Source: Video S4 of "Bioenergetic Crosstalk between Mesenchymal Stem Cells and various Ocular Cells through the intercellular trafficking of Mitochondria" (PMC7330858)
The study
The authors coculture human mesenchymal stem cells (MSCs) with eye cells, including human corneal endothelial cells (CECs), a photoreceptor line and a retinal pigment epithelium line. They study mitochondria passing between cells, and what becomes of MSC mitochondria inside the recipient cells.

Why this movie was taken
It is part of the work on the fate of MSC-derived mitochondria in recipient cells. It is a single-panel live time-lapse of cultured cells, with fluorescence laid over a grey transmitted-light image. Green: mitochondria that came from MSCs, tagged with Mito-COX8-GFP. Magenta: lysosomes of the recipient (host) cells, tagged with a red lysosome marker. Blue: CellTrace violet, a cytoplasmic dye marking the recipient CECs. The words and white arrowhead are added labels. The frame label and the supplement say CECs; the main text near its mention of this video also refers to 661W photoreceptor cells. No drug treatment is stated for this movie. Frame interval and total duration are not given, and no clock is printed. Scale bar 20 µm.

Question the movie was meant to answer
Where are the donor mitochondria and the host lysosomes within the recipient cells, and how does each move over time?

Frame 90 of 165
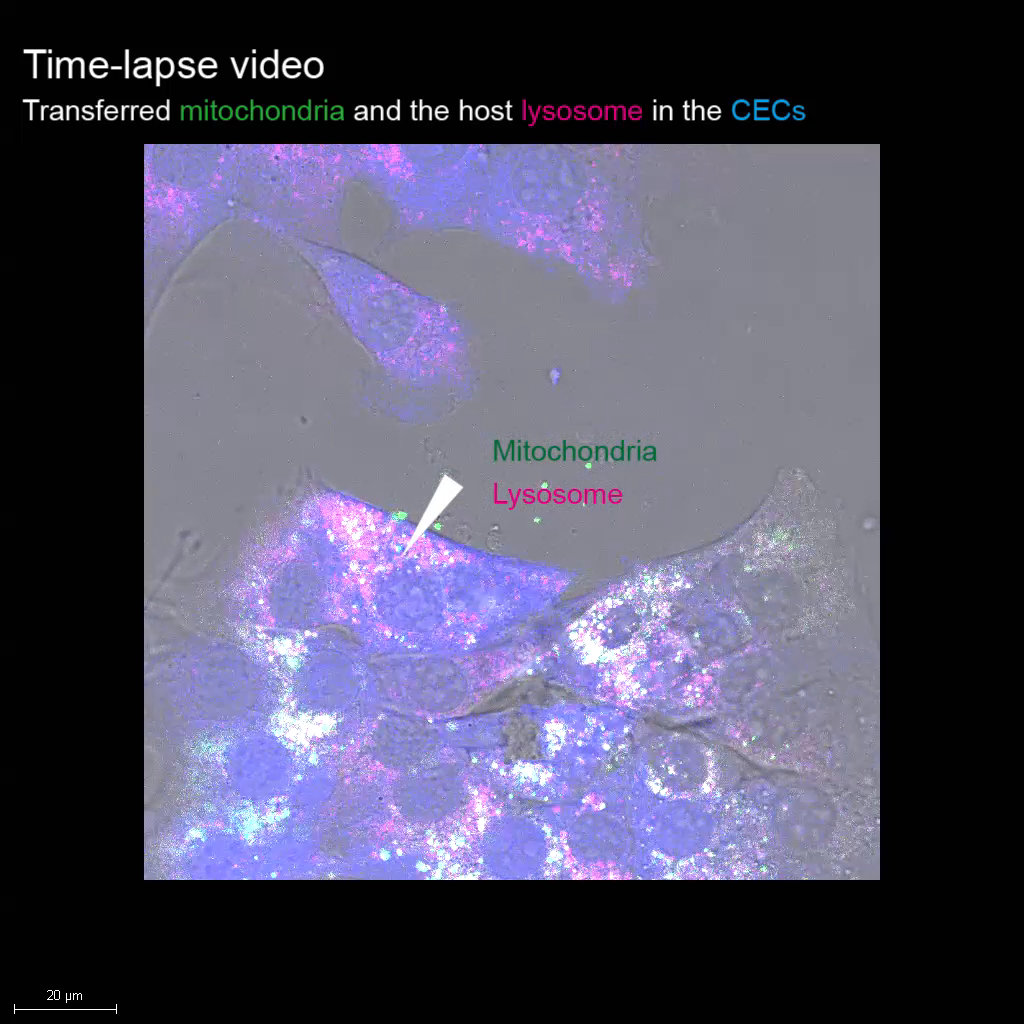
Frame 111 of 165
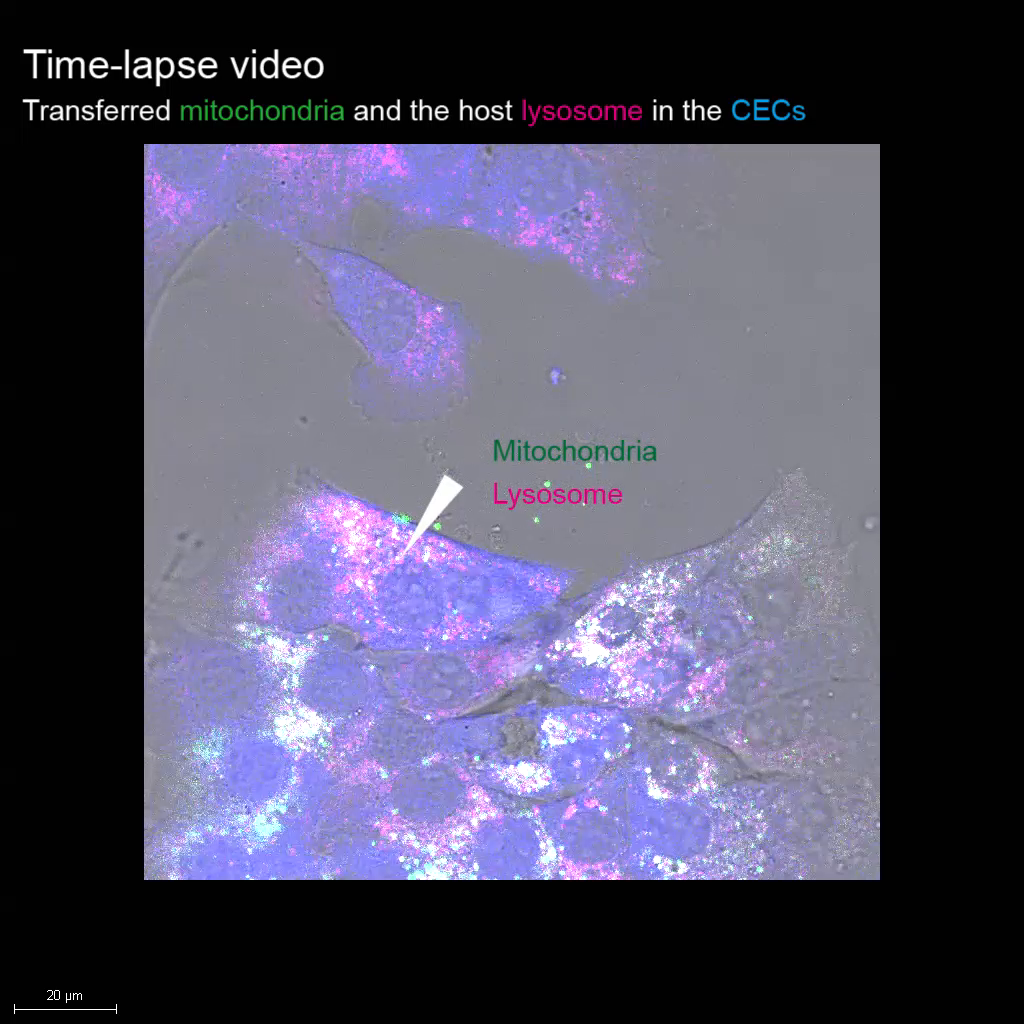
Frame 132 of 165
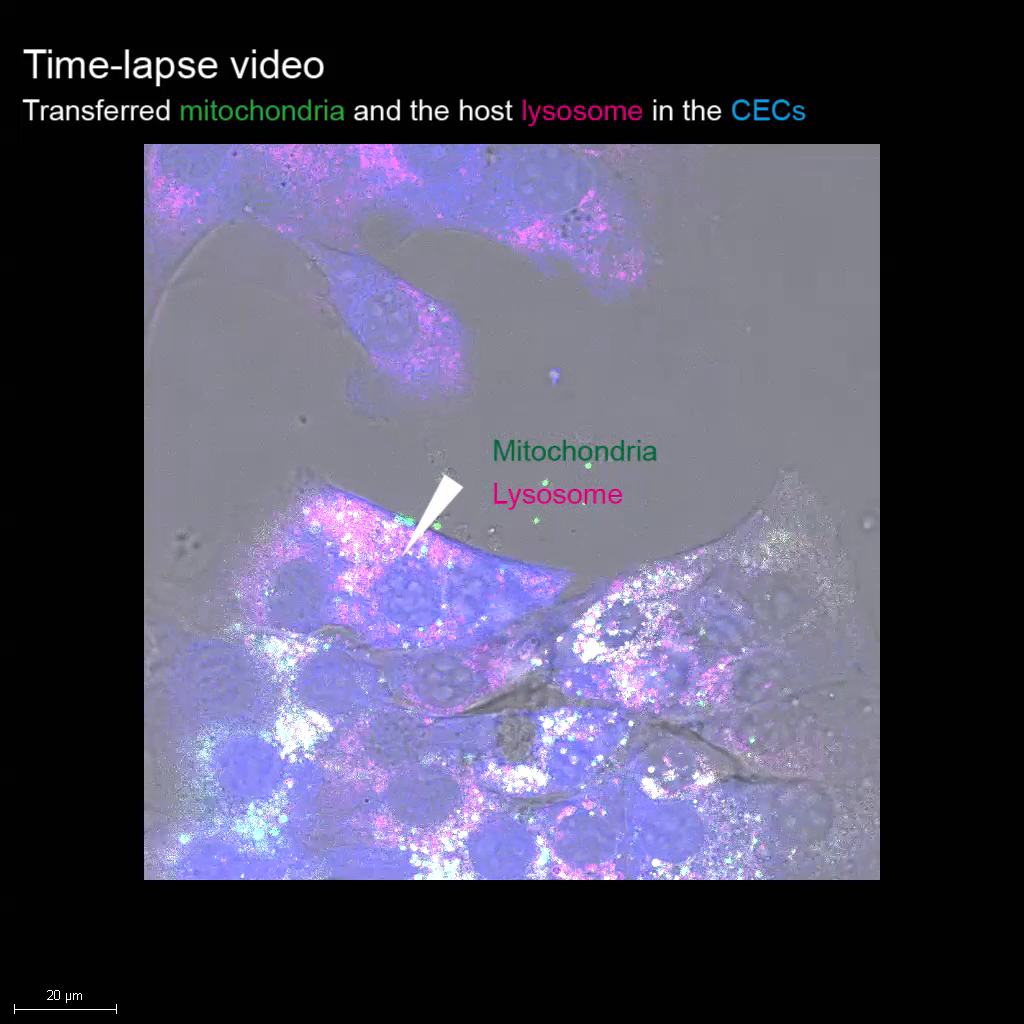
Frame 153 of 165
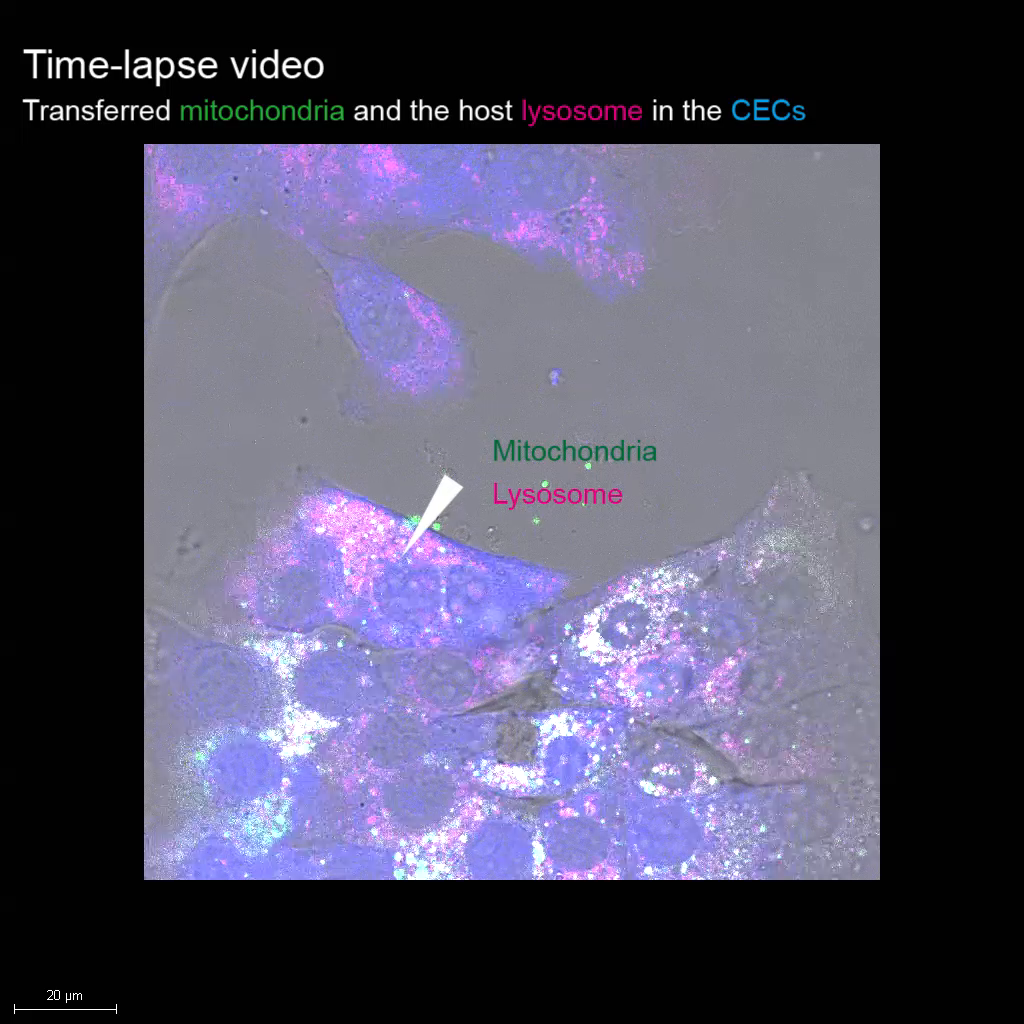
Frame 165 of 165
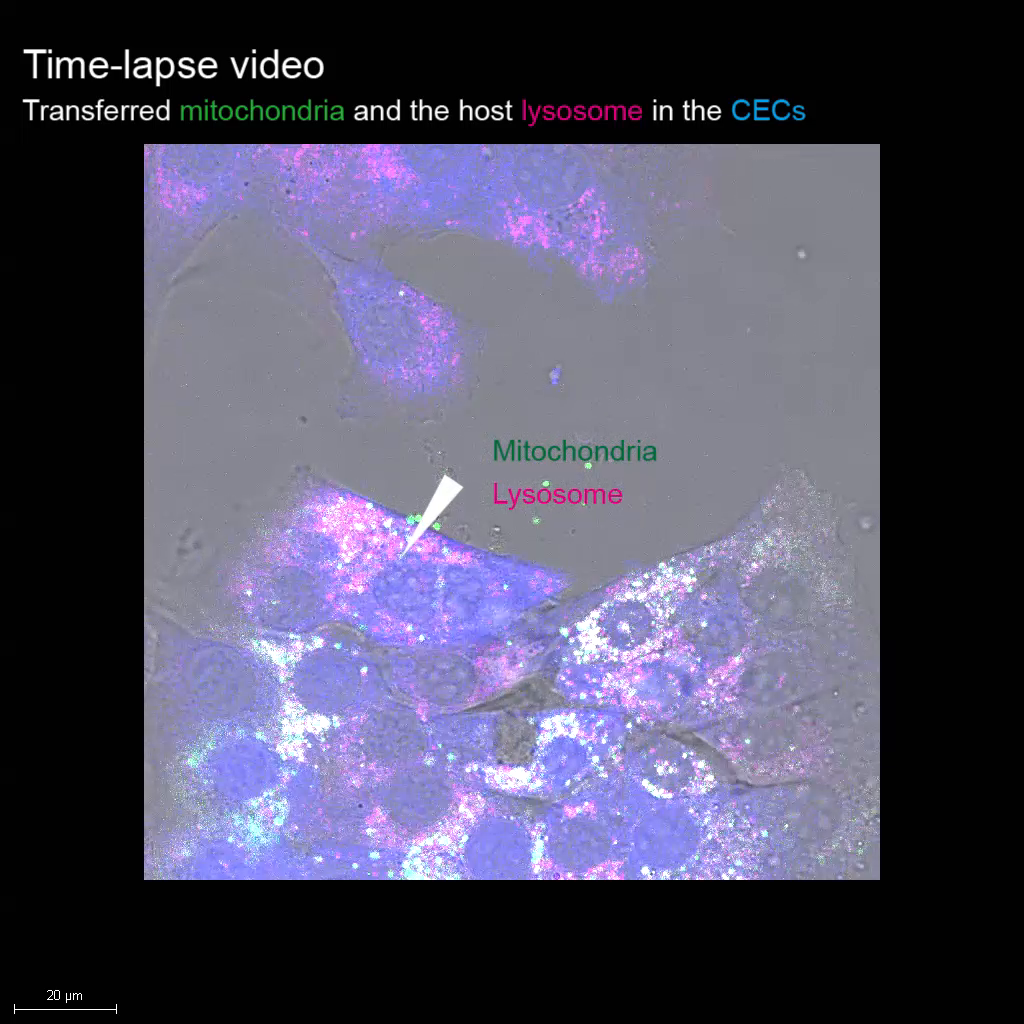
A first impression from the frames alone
An edge-attached donor GFP cluster slides along the recipient cell border while detached GFP particles stay still. Seen: the cluster sits at a nearly fixed place on the marked cell's border for roughly the first two thirds of the movie. It then shifts about 3-5 µm (rough estimate from the scale bar) along the border toward a second GFP spot, ending close to it. From about frames 127-153 part of it also overlaps CellTrace signal. The GFP particles lying in the open gap do not move, so stage drift is unlikely. My notes said that outside particles all stay put, and this cluster is an exception. Known: particles bound to a cell surface can be carried by cortical actin or membrane flow before uptake. Inference: this may be donor material held on the recipient surface and carried by it, possibly an early step of engulfment. That would mean released material is not ignored by the recipients. Movement of the underlying edge is the simplest rival explanation.

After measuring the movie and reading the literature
Mitochondria-marked clump slips along a cell's edge
In one film, the one donor-labelled clump that overlaps a recipient cell's rim slides about 3.4 µm along it in the second half, while three green specks just outside or away from the cell stay put; whether the clump lies outside or inside the cell, and what moves it, is untested.

The tests that would settle this cannot be run here: there is one focal plane, merged colours, no membrane stain, no drug and no clock. So where the clump sits and what moves it stay untested.

In this coculture, green marks mitochondria made by stem cells and blue fills the corneal recipients. One green clump overlaps the free border of the labelled cell, part over blue cytoplasm and part over bare dish.

The clump does move: 1 of 1 border clump, in one cell of one movie. It is nearly still until about frame 85, then travels steadily along the border and ends about 3.4 µm away. The first reader's start at frame 113 is late. Three green specks clear of the cell and label shift by about 2 px or less, against 17 px for the clump, so drift is not the cause. The gap to the nearest speck falls from 8.3 to 4.9 µm; they do not meet. That speck lies about 1 to 1.8 µm outside the fitted border, so it may rest on the dish and is not proof that attached objects elsewhere stay still.

Does the clump slide along the cell, or does the cell edge take it along? The evidence is mixed. Two of three nuclei move the other way; the third reads -6 or +6 px depending on the channel. The border behind the clump bulges outward by 0.4 to 0.8 µm late in the film. Lysosomes just under the border shift by 14 px in the clump's direction, close to its own travel, though that strip is distorted by the bulge and the arrow; a deeper strip shows no steady shift. Movement together with peripheral cytoplasm is therefore not excluded.

The idea of early engulfment is not supported. Overlap with the blue dye is present in frame 1 at 63% of the clump's pixels and rises to 84% near frame 122, then falls to 73%. The clump neither enters the cell nor dims.

The passages of the paper read do not mention the event, nor do Figures 6, S2 and S6. Surface-attached mitochondria being engulfed are known from isolated mitochondria, and cortical flow carrying surface particles is known for viruses. Only the slow travel along the border is left as new.

The best reading is donor material held at the rim and carried by local border or cortical movement, about 50% likely. It is a real but single and unresolved event, and no other movie viewed offers a match.

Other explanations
1. Bulk local shift or protrusion of the cell edge takes the clump with it, no sliding relative to the rim (about 25%). For: border left of the clump bulges outward late; peripheral lysosome median shifts 14 px the same way; one nucleus-2 reading is +6 px. Against: the bulge is 0.4-0.8 µm across the border versus 3.4 µm along it; two of three nuclei go the other way; the lysosome strip is fixed while the border advances and is crossed by the drawn arrow, so its shift may be partly geometric.
2. Clump already inside the thin rim, moving as ordinary intracellular cargo (about 20%). For: over half its pixels are cyan-tinted from frame 1. Against: its green part protrudes past the blue border in the frames viewed.
3. Material being shed by the recipient or left by a donor (about 4%). The paper reports GFP bubbles leaving cells from day 8; S4 is tied to 48 h.
4. Drift, splicing or display artefact (about 1%): static specks and debris, no repeated frames. Arrow occlusion may bias the last centroids.

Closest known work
Nearest: PMC4190914 (opened, passages): time-lapse of isolated mitochondria; cells 'seemed to recognize and engulf actively exogenic mitochondria attached to their surfaces'. Same: mitochondria at the recipient surface. Differs: isolated mitochondria, real uptake. Left as new: only the slow travel along the border, seen once, in a contact coculture.
PMC5634993 (opened, passages): EGFP mitochondria on the cell surface with actin-rich ruffles, macropinocytosis. Differs: osteosarcoma cells; surface stage in fixed cells.
PMC4868981 (opened, passages): live approach and EM of engulfment by extensions. Differs: isolated mitochondria, minutes.
PMC2518865 (opened, passages): virus particles outside cells carried along protrusions by actin retrograde flow, 2.2 µm/min. Same: surface-bound transport. Differs: far smaller cargo, inward along filopodia, drug-tested; S4 has no clock so speeds cannot be compared.
PMC2777510 (search listing only): review of virus drifting on the plasma membrane.

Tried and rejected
Phase correlation inside the cell locked to zero shift on deforming or blocky regions, so template matching was used for nuclei. Right-tip tracking jumped to a neighbour. Edge-following lysosome-front positions were unusable because of the drawn arrow; the fixed-strip medians are reported although they go against sliding. Automatic tracking of GFP in S6 jumped between objects. First crops missed the cluster. Six literature searches gave no report of mitochondria sliding along a recipient border. Withdrawn from the first draft: calling the second spot an edge-attached control.

